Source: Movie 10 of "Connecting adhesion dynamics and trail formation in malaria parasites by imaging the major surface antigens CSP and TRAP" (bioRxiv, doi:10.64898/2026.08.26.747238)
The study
The authors film living Plasmodium berghei sporozoites, the stage injected by mosquitoes, on a flat surface in medium. They use orbital ring TIRF microscopy, which evenly excites only fluorophores close to the glass, to follow fluorescently tagged proteins during gliding motility. TRAP is a membrane-spanning adhesin that is secreted at the front (apical) end and links the substrate to the parasite's actin-myosin motor. It is normally cut by a rhomboid protease.

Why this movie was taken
It belongs to the tests of what TRAP cleavage does. The sporozoite expresses GFP-TRAP VAL, a GFP-tagged TRAP with a mutated cleavage site that rhomboid proteases cannot cut efficiently. No inhibitor is mentioned for this movie. It is a single panel in inverted grey, so darker means more GFP-TRAP VAL signal near the glass. Frames are 1 s apart; the printed clock (min:s) runs from 00:00 to 03:10. Scale bar 5 µm. The paper does not label the front or rear end in this movie.

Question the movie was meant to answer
When TRAP cannot be cut efficiently, how does the sporozoite move, if at all, and where is the TRAP signal over time?

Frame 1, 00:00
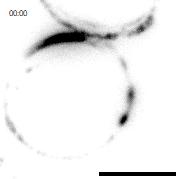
A *Plasmodium berghei* sporozoite, a crescent-shaped cell more than 10 µm long, normally glides by secreting TRAP at its apical end, where the adhesin's outer part binds the substrate and its cytoplasmic tail couples to the actin-myosin motor beneath the plasma membrane. The motor drives TRAP rearward and so pushes the cell forward, and rhomboid cleavage then releases the adhesin from the membrane. GFP-TRAP VAL resists that last step, so the movie asks whether the parasite can still let go of its attachments, and where the uncut protein goes.

At the start, GFP-TRAP VAL is concentrated in a curved stretch of about 4 µm. This may be TRAP at a surface contact, TRAP still stored in secretory organelles (micronemes), or both: TRAP is known to be stored inside sporozoites in a pattern that spares the nucleus (PMC12583564), and TIRF cannot tell a shallow internal store from the surface. One end of this stretch tapers and the other is blunt and joins a thin strand, but one frame cannot tell front from rear. Two further strong patches lie along the same curve and could belong to the same cell or be deposits. The weaker GFP along a ring about 8 µm across, and along a second arc meeting the cell, is probably trail from earlier gliding. That would mean parasites here could move and leave TRAP behind, by residual cleavage or by shedding membrane. Whether this one is moving now is not yet visible.

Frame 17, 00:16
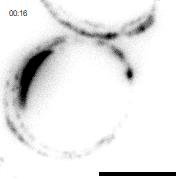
The sporozoite is gliding vigorously, so poor TRAP cleavage has not stopped its motor from gaining traction or its attachments from turning over. It closes one lap of the roughly 8 µm ring in 14–15 s, averaging about 1.8 µm/s. In other work, sporozoites with this cleavage-site mutation averaged only about 0.5 µm/s and often stuck (PMC3406075). The pace is not even: between 00:12 and 00:13 front and rear advance only about 0.4–0.7 µm, then recover. The tapered end always leads, which makes it the apical front.

The two strong patches across the ring at 00:00 travel with the parasite, the last staying about 11–12 µm behind its tip, so they mark its rear part. Cleavable GFP-TRAP sporozoites in the same study also carry a bright apical signal and a second signal in the rear half, often a few micrometres ahead of the rear pole. These patches may therefore be stored TRAP behind the nucleus, and need not be uncut TRAP gathered at the pole. The dim middle may be the nuclear region, body lifted from the glass, or both.

Fainter GFP beads appear along the freshly travelled path and then stay put, so some GFP-TRAP VAL is still left on the substrate. Residual cleavage, or rear membrane tearing off with intact TRAP, could each explain this. The neighbouring arc stays fixed, as expected of an older trail.

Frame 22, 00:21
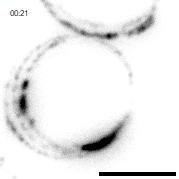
The sporozoite keeps circling at almost 2 µm/s, covering roughly 40% of a lap in 5 s. Adhesions between parasite and glass must therefore still be breaking or slipping as fast as new ones form.

The rear is hauled along at the same pace: the two rear patches stay about 1.3–1.5 µm apart and the last remains about 11–12 µm behind the tip. They fade into one band at 00:18, during a rear step of about 2.5 µm, and are distinct again by 00:19. The rear may briefly lift from the glass, or its fast movement during the exposure may smear the signal. Both patches are strong and distinct at 00:19 after another fast step, so strong rear signal does not by itself mean a strong brake. A faint line joins the patches to the front region at 00:19, which supports one continuous cell with a dim middle.

Where the rear patch sat at 00:16, only faint beads remain, so most of this TRAP travels with the parasite and little is shed. On one side the cell runs just inside its older trails, so its circle is not perfectly repeated. The front's most intense zone is shorter and thinner at 00:21, probably reflecting a changing contact with the glass.

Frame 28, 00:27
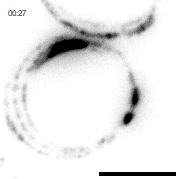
The sporozoite keeps gliding, just under half a lap in 6 s, and slows briefly again, as it did at 00:12–00:13. Front and rear drop together to roughly 1 µm/s between 00:24 and 00:25, then recover to about 2 µm/s. The front's contact zone is thin at 00:25 and broad by 00:27. The last rear patch is reduced to a faint tail at 00:26, as the rear moves more than 2 µm, and returns at 00:27. This could be stick-slip: adhesions under the rear, perhaps including uncut TRAP, may hold until motor force peels them off and the rear briefly lifts. Smearing of a fast-moving rear could also dim the patch. Two such slowdowns in one cell cannot show that the mutation causes them.

A faint line links front and rear through the slowdown, including where no trail lay at 00:21. It supports a continuous cell with a dim middle, either the nuclear region or body held off the glass.

Where the rear patches sat at 00:21, a new beaded track remains inside the older ones. Each pass therefore still deposits some GFP-TRAP VAL, while most of the signal stays with the parasite.

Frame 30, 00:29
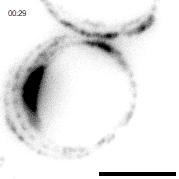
The sporozoite slows and then surges again, repeating the slow-fast pattern. From 00:27 to 00:28 front and rear advance only a little over 1 µm. The next second carries the front at least 2 µm and the rear about 3 µm.

Both rear patches stay strong during the slow step. With the surge the last one nearly vanishes, leaving a single elongated patch with a faint tail. Stick-slip would explain this if rear adhesions grip until motor-driven tension peels them off and the rear end lifts. Fast movement during the exposure would also draw two patches into one streak, so peeling is not shown directly. The patches may include TRAP stored inside the cell, so uncut surface TRAP is only one candidate for the grip. The front's contact reaches closer to the tip at 00:28 and shortens by 00:29, so changing grip there may also set the pace.

Fresh faint deposits remain where the rear patches sat at 00:27 and 00:28, suggesting that the glass keeps some GFP-TRAP VAL when rear contacts break. Residual cleavage and membrane tearing still cannot be distinguished.

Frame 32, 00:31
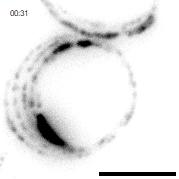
The sporozoite finishes its surge and then slows again, another cycle in which rear signal and speed seem linked. From 00:29 to 00:30 the front covers a little over 2 µm, while the leading rear patch moves nearly as far. Over the next second both advance only about 0.6–0.9 µm.

The last rear patch, almost gone at 00:29, is back by 00:30, and both patches stay strong through the slow step, about 1.3–1.4 µm apart. The rear pole may re-engage the glass as it comes back down and brake the cell, with uncut TRAP among the possible bonds. Equally, the patches may simply sharpen again once the rear moves slowly. The quick recovery argues against loss of much GFP-TRAP VAL as the cause of the fading. The front's contact also narrows and shortens, so weaker traction there could equally explain the slowing.

Where the elongated rear patch lay at 00:29, only a faint track remains, so most of the protein has again travelled with the parasite.

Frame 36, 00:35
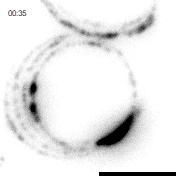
The sporozoite now glides at a slower, steadier pace, about 1.2 µm/s against the earlier 2 µm/s or so, covering roughly a fifth of a lap in 4 s. Front and rear keep step. Both GFP-TRAP VAL patches at the rear stay strong, about 1.3–1.5 µm apart, with no surge. This would fit a sliding brake at the rear whose bonds break and re-form. If the patches are mainly stored TRAP, however, their strength says only that the rear lies close to the glass. Lower motor output could also explain the pace.

The front's contact zone thins and stretches toward the tip by 00:34, then broadens, while its trailing edge advances at nearly the same rate. Changing apical contact is therefore a weaker explanation for speed here.

A short GFP streak stays fixed just behind where the last patch sat at 00:31, roughly where the rear would have lingered during the preceding slow step. The lingering rear probably shed some TRAP there, by cleavage or membrane tearing, but most still travels with the cell.

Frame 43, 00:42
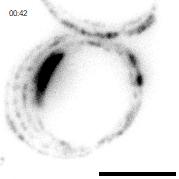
The sporozoite speeds up again and keeps going even while its front end nearly loses contact with the glass. It covers about half a lap in 7 s, rising from about 1.2 to 2 µm/s or more by 00:38–00:40, dipping to about 1.4 µm/s, then recovering. Both rear patches are strong until 00:38. At 00:39, when the rear moves more than 2 µm, they merge into one patch with a faint tail, and they are distinct again by 00:40. The fading thus accompanies fast rear steps once more, through lifting, smearing or both.

At 00:41 the front fades to a thin arc while the rear stays strong, then returns fully by 00:42. The front probably lifted briefly, possibly on meeting the neighbouring trail at 00:40. Remaining contacts evidently give enough traction.

A fixed bead shows behind the front contact at 00:37, before the rear arrives, and outlasts its passage. It may be a fresh deposit or older trail; if fresh, shedding is not confined to the rear. Most GFP-TRAP VAL still travels with the cell.

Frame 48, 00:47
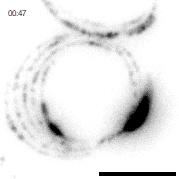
The sporozoite makes its largest surge yet, the clearest sign so far that its advance comes in bursts. It advances about 1.5–1.9 µm/s until 00:44, then front and rear both jump roughly 3.5–4 µm by 00:45, and drop back to about 1.4 µm in the next second. A dropped frame could mimic such a jump, but just before it, at 00:44, the last GFP-TRAP VAL patch fades and the pair merges into one faint streak. Both patches are distinct and strong again by 00:46, as the cell slows. Here the rear dims before the jump, which suits loss of rear contact ahead of release. Which bonds give way is not visible, and strong patches at 00:19, after a step of about 2 µm, show that they need not mean slow gliding.

The front's contact is long and thin after the surge and broadens by 00:47, so apical detachment may have contributed. The apical end now runs slightly outside its earlier track, while the rear still follows the ring. Faint GFP remains where the rear passed at 00:45, but most TRAP again travels with the parasite.

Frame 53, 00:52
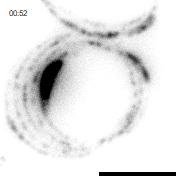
The sporozoite keeps its traction, covering slightly more than half a lap in 5 s at about 2 µm/s, with another surge. Front and rear both advance about 3 µm between 00:48 and 00:49, as the two rear GFP-TRAP VAL patches become one; by 00:50 both are back and the pace falls to about 1.8 µm/s. This repeats the pattern expected if rear adhesions peel and re-form. At 00:52, however, the rear fades to a thin arc without a clear acceleration, so loss of contact there is not enough for a surge, although one could follow.

The front brushes the neighbouring trail at 00:49–00:50 without stalling, and the trail remains, so TRAP on the glass does not visibly trap the parasite. The rear follows the front's outward detour. A faint streak there shows before the rear arrives and persists after it passes, adding weight to shedding ahead of the rear pole, though the cell body could explain its early signal.

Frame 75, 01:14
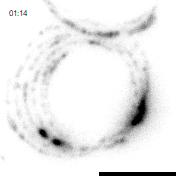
The sporozoite keeps gliding but now clearly alternates between fast and slow phases, completing roughly one and a half laps in 22 s. The fading of the rear at 00:52 is followed by a surge: front steps reach about 2.7 µm in each of the next two seconds, the rear dims almost completely at 00:53, and both rear GFP-TRAP VAL patches are back at 00:54. The cell then crawls at about 1 µm/s, dropping to about 0.6 µm/s at 00:59 with both patches strong.

After a brief recovery at 01:00–01:01 the front nearly disappears from the glass from 01:01 to 01:03, leaving a faint haze beyond the neighbouring trail, and comes down across that trail at 01:03–01:04. The front has probably lifted and swung outward while the rear creeps at roughly 0.5–1 µm/s, so lost apical traction may explain this slowdown. Once the front is back, the rear jumps about 4 µm by 01:08. Another slow step follows at 01:10–01:11, and a surge of 2.5–3 µm at 01:12.

The parasite swings onto an outer path by 01:07, over 1 µm outside its 00:52 track, and the rear follows. Deposited TRAP therefore does not bind it to one track. A faint streak just behind the front contact at 00:52 stays fixed through 01:14, consistent with some shedding ahead of the rear pole, or an older deposit. Most of the signal still travels with the cell.

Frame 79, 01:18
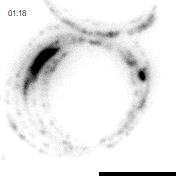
The sporozoite returns to fast gliding, covering more than 40% of a lap in 4 s, and its two rear contacts can let go separately. Both GFP-TRAP VAL patches nearly vanish at 01:15 while the front advances only about 1.4 µm; by 01:16 they are back and the front has moved almost 3 µm further. A continuous faint band joins rear and front while the patches are dim, supporting temporary lifting of one long cell.

The cell slows to about 1.6–2.2 µm/s, then front and rear jump about 3.5 µm by 01:18. This time the leading rear patch fades and the last stays strong. A surge therefore does not require the last patch to detach, and uncut TRAP there can probably slip along the glass. The front contact is broad before and after the jump, so strong apical traction could also drive it.

The front brushes the neighbouring trail at 01:17 without stalling. Only faint deposits mark the passed track, so most TRAP still travels with the parasite.

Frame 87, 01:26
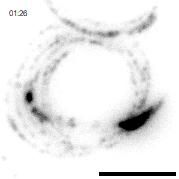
The sporozoite passes from bursts of fast gliding to the strongest rear hold so far, and its body begins to uncurl. It surges at 01:19, slows to about 1 µm in the step to 01:21 as its rear leaves the neighbouring trail, and surges about 2.7 µm to 01:22. The front's GFP-TRAP VAL then dims over 01:22–01:23, so loss of apical traction may have started the slowdown.

The rear hold outlasts that dimming. From 01:23 to 01:26 the last rear patch stays intense but creeps only about 0.8 µm, while the front, strong again by 01:25, advances roughly twice as far and swings outward off the ring. The straight distance from rear patch to tip grows from about 7.4 to nearly 9 µm, and a faint beaded line between them now cuts inside the old tracks. The motor is probably pulling at the front against an anchored rear, straightening the naturally curved cell. Uncut TRAP is a plausible anchor, since sporozoites with this mutation have been seen to stick at their posterior end (PMC3406075), but the rear bonds themselves are not resolved. Active bending could contribute.

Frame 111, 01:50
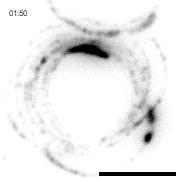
The rear hold at 01:26 gives way abruptly, and the sporozoite continues in stops and bursts, about 1.4 laps in 24 s. The rear creeps just under 1 µm to 01:27, then jumps roughly 4 µm by 01:28 while the front moves about 3 µm. The straight distance from rear to tip is back to about 7 µm by 01:28–01:29, so the cell re-curves within a second or two of release, as expected if tension between a pulling front and an anchored rear had straightened it.

From 01:30 to 01:34 the front is faint or missing, and the rear slows to about 1 µm/s, consistent with weakened apical traction. Yet from 01:35 to 01:37, as the front's contact returns and strengthens, the rear creeps only about 0.4 µm/s, so a rear hold may be acting as well. The cell surges more than 3 µm at 01:39, nearly stops at 01:41–01:42, and surges again by 01:43–01:44 on a loop over 1 µm outside older tracks in places.

Shedding is now clearest toward the rear: a compact GFP-TRAP VAL bead stays where the back of the rear patch sat at 01:42, and fresh streaks mark other stretches of its path. Membrane tearing would suit such a compact remnant, but residual cleavage remains possible. Both rear patches persist, so much of the TRAP still travels with the cell.

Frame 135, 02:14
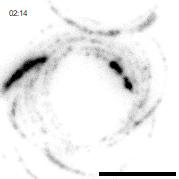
The sporozoite keeps gliding but opens its loop well beyond the ring, so deposited TRAP still does not confine it to one track. It moves in bursts: front and rear jump about 3.5 µm at 01:52, slow to about 0.6–1.2 µm/s from 01:53 to 01:55, and the rear surges again, by 2–3 µm per second, at 01:56–01:57. The front leaves the recorded area at 01:57 and re-enters on the far side of this wider loop at 02:00.

The pace then falls to about 0.6 µm/s at 02:06–02:10, although the front's contact is strong and broad. Weak apical grip therefore does not readily explain this slowdown. The tip-to-rear distance is near 9 µm at 02:10, so the cell is again more open than at 01:28–01:29, and a holding rear may be straightening it. Front and rear surge at 02:11–02:12, by about 3 µm or more in the second step. By 02:13–02:14 the rear has nearly stopped again at about 0.3 µm/s, with both patches strong.

A GFP-TRAP VAL streak remains where the rear sat at 01:58, with beads along the new outward path, and the compact bead persists through 02:10. Shedding continues, but much of the TRAP still travels with the cell.

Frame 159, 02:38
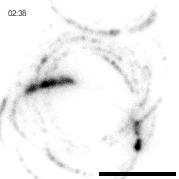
The sporozoite makes its widest loop yet, then loses and regains its apical hold, landing on a new course. Front and rear crawl at about 0.45 µm/s until 02:18. A burst ends the hold: between 02:20 and 02:21 the front jumps more than 3 µm and the rear at least as far. The rear then creeps along the edge of the recorded area at well under 1 µm/s until 02:26, and the front re-enters by 02:27.

At 02:30 the front touches the glass only at a small spot, and from 02:31 to 02:34 it has no contact. A faint diffuse haze sweeps into the ring meanwhile, as expected of a lifted front just beyond the TIRF layer, while the rear patches come into view and stay strong. The front lands inside the ring at 02:35 and its contact strengthens by 02:38. The rear advances only about 1.2–1.4 µm from 02:34 to 02:38. The rear evidently keeps the parasite on the glass while its free front swings to a new site. Uncut TRAP may help hold it, although lost apical traction could itself explain the slowing.

A beaded arc marks where the rear patches sat at 02:14. Another GFP-TRAP VAL deposit, uncovered behind the front by 02:18, precedes the rear's arrival, supporting shedding ahead of the rear pole unless it is older trail.

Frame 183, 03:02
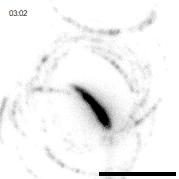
The rear hold seen at 02:38 continues, then gives way. Up to 02:42 the rear patches creep only about 0.9 µm, while the front, in strong contact, pulls beyond the recorded area. A nearly straight beaded line joins front to rear, so the sporozoite is probably again stretched between motor traction and an anchored rear, where uncut TRAP may contribute. The strong apical contact argues against lost front grip as the sole cause of the slow rear. The rear then covers about 6 µm by 02:46, its largest step coming at once on release, and leaves by 02:49.

Two faint GFP-TRAP VAL deposits persist through 03:02 near where the rear pair sat at 02:46, with a thinner trail behind. This is clear shedding, though cleavage and membrane tearing remain indistinguishable.

From 02:56–02:58 a sporozoite, probably the same one after a wider loop, re-enters. Its tapered front advances about 1 µm/s into the ring, and its contact strengthens by 03:00–03:02 without exceeding earlier ones. Its rear is probably still outside the recorded area.

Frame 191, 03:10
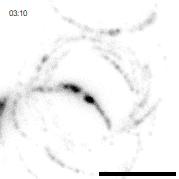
The sporozoite ends the movie with another rear hold and the start of its release. The twin GFP-TRAP VAL patches arrive behind the front by 03:05, supporting one parasite returning. Front and rear move fast, about 2 µm/s or more, until 03:04. The rear creeps only about 0.3 µm/s from 03:05 to 03:09, before its last patch moves about 0.75 µm and the leading one 1.1 µm by 03:10. The hold begins where the front's strong contact lay at 03:02. Rear adhesions, uncut TRAP among them, may be gripping there, but the partly hidden front also slows, so weaker motor output remains possible.

As the rear leaves, a thin GFP-TRAP VAL streak nearly 2 µm long extends back to its resting point at 03:05. This could be a membrane tether drawn from the rear, or the narrow rear end of the cell beyond the last patch. A similar strand lay there at 03:03, so material left behind the front could also explain it.

Inefficient TRAP cleavage thus does not abolish gliding here: the parasite moves in bursts, carrying most of its TRAP signal along while shedding some.

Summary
A sporozoite glides by secreting TRAP at its front, binding it to the substrate and driving it rearward with the actin-myosin motor; cleavage normally helps release these bonds. With poorly cleavable GFP-TRAP VAL, this parasite still circles at nearly 2 µm/s on average, closing its first lap of the roughly 8 µm ring in 14–15 s. It carries a broad front signal and two patches toward the rear. Its pace is uneven from early on, with a near-stall at 00:12–00:13, and slow steps alternate with surges of 3–4 µm in a second (00:45, 00:49, 00:53, 01:28, 01:39).

At 01:23–01:26 the rear nearly stops while the front advances; the cell uncurls, then re-curves within a second or two of release at 01:28. Slow phases become longer (02:06–02:10, 02:13–02:19, 02:34–02:42, 03:05–03:09) as its path widens beyond the recorded area. The front also leaves the glass at times (01:01–01:03, 02:31–02:34) and lands elsewhere. A sporozoite returning at 02:56–02:58 is probably the same one. Faint trails accumulate throughout, so some TRAP is shed while most of the signal travels with the cell.

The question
The movie answers this partly. The sporozoite moves, mostly in circles and often fast, but in bursts with rear holds (01:23–01:27, 02:13–02:19, 02:38–02:42, 03:05–03:09). Other work found sporozoites with this mutation slower, about 0.5 µm/s, and often stuck at their rear (PMC3406075). TRAP signal stays at the front and in two patches toward the rear (00:00, 01:50, 03:10), with weaker deposits left on the glass. This need not mean that uncut TRAP gathers at the rear: cleavable GFP-TRAP sporozoites in the same study also show a bright front and a second signal in the rear half, and TRAP is stored inside the cell around, but not over, the nucleus (PMC12583564). Strong rear patches also accompany fast gliding (00:04, 00:19), so they do not alone set the speed. TIRF hides lifted regions, and one cell cannot show that the mutation causes the holds.

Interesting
1. The rear signal usually forms two patches about 1.4 µm apart, which can fade separately (01:18). They may be stored TRAP behind the nucleus or surface adhesion sites, and they often blur into a streak as the rear jumps (00:29, 00:39). The pattern is clear, its identity uncertain. A microneme or nuclear marker, with surface-only labelling of TRAP, would distinguish these.

2. The cell seems to straighten when the rear holds (01:26, probably 02:42), and after the first hold it re-curves as the rear jumps about 4 µm (01:28). Its cytoskeleton may store elastic energy that helps power the surge. I am moderately sure of the stretching, unsure of the energy storage. Whole-cell imaging with traction force microscopy, or laser release of the rear, could test it.

3. A thin strand nearly 2 µm long extends behind the last patch at 03:10, and compact deposits remain elsewhere (01:42–01:50). Adhesions may be released by tearing membrane. Confidence is low, because a similar strand lay there at 03:03 and the narrow rear of the cell may extend past the last patch. Labelling the membrane and both ends of TRAP would show whether deposits contain intact protein in membrane or only the cleaved outer part.

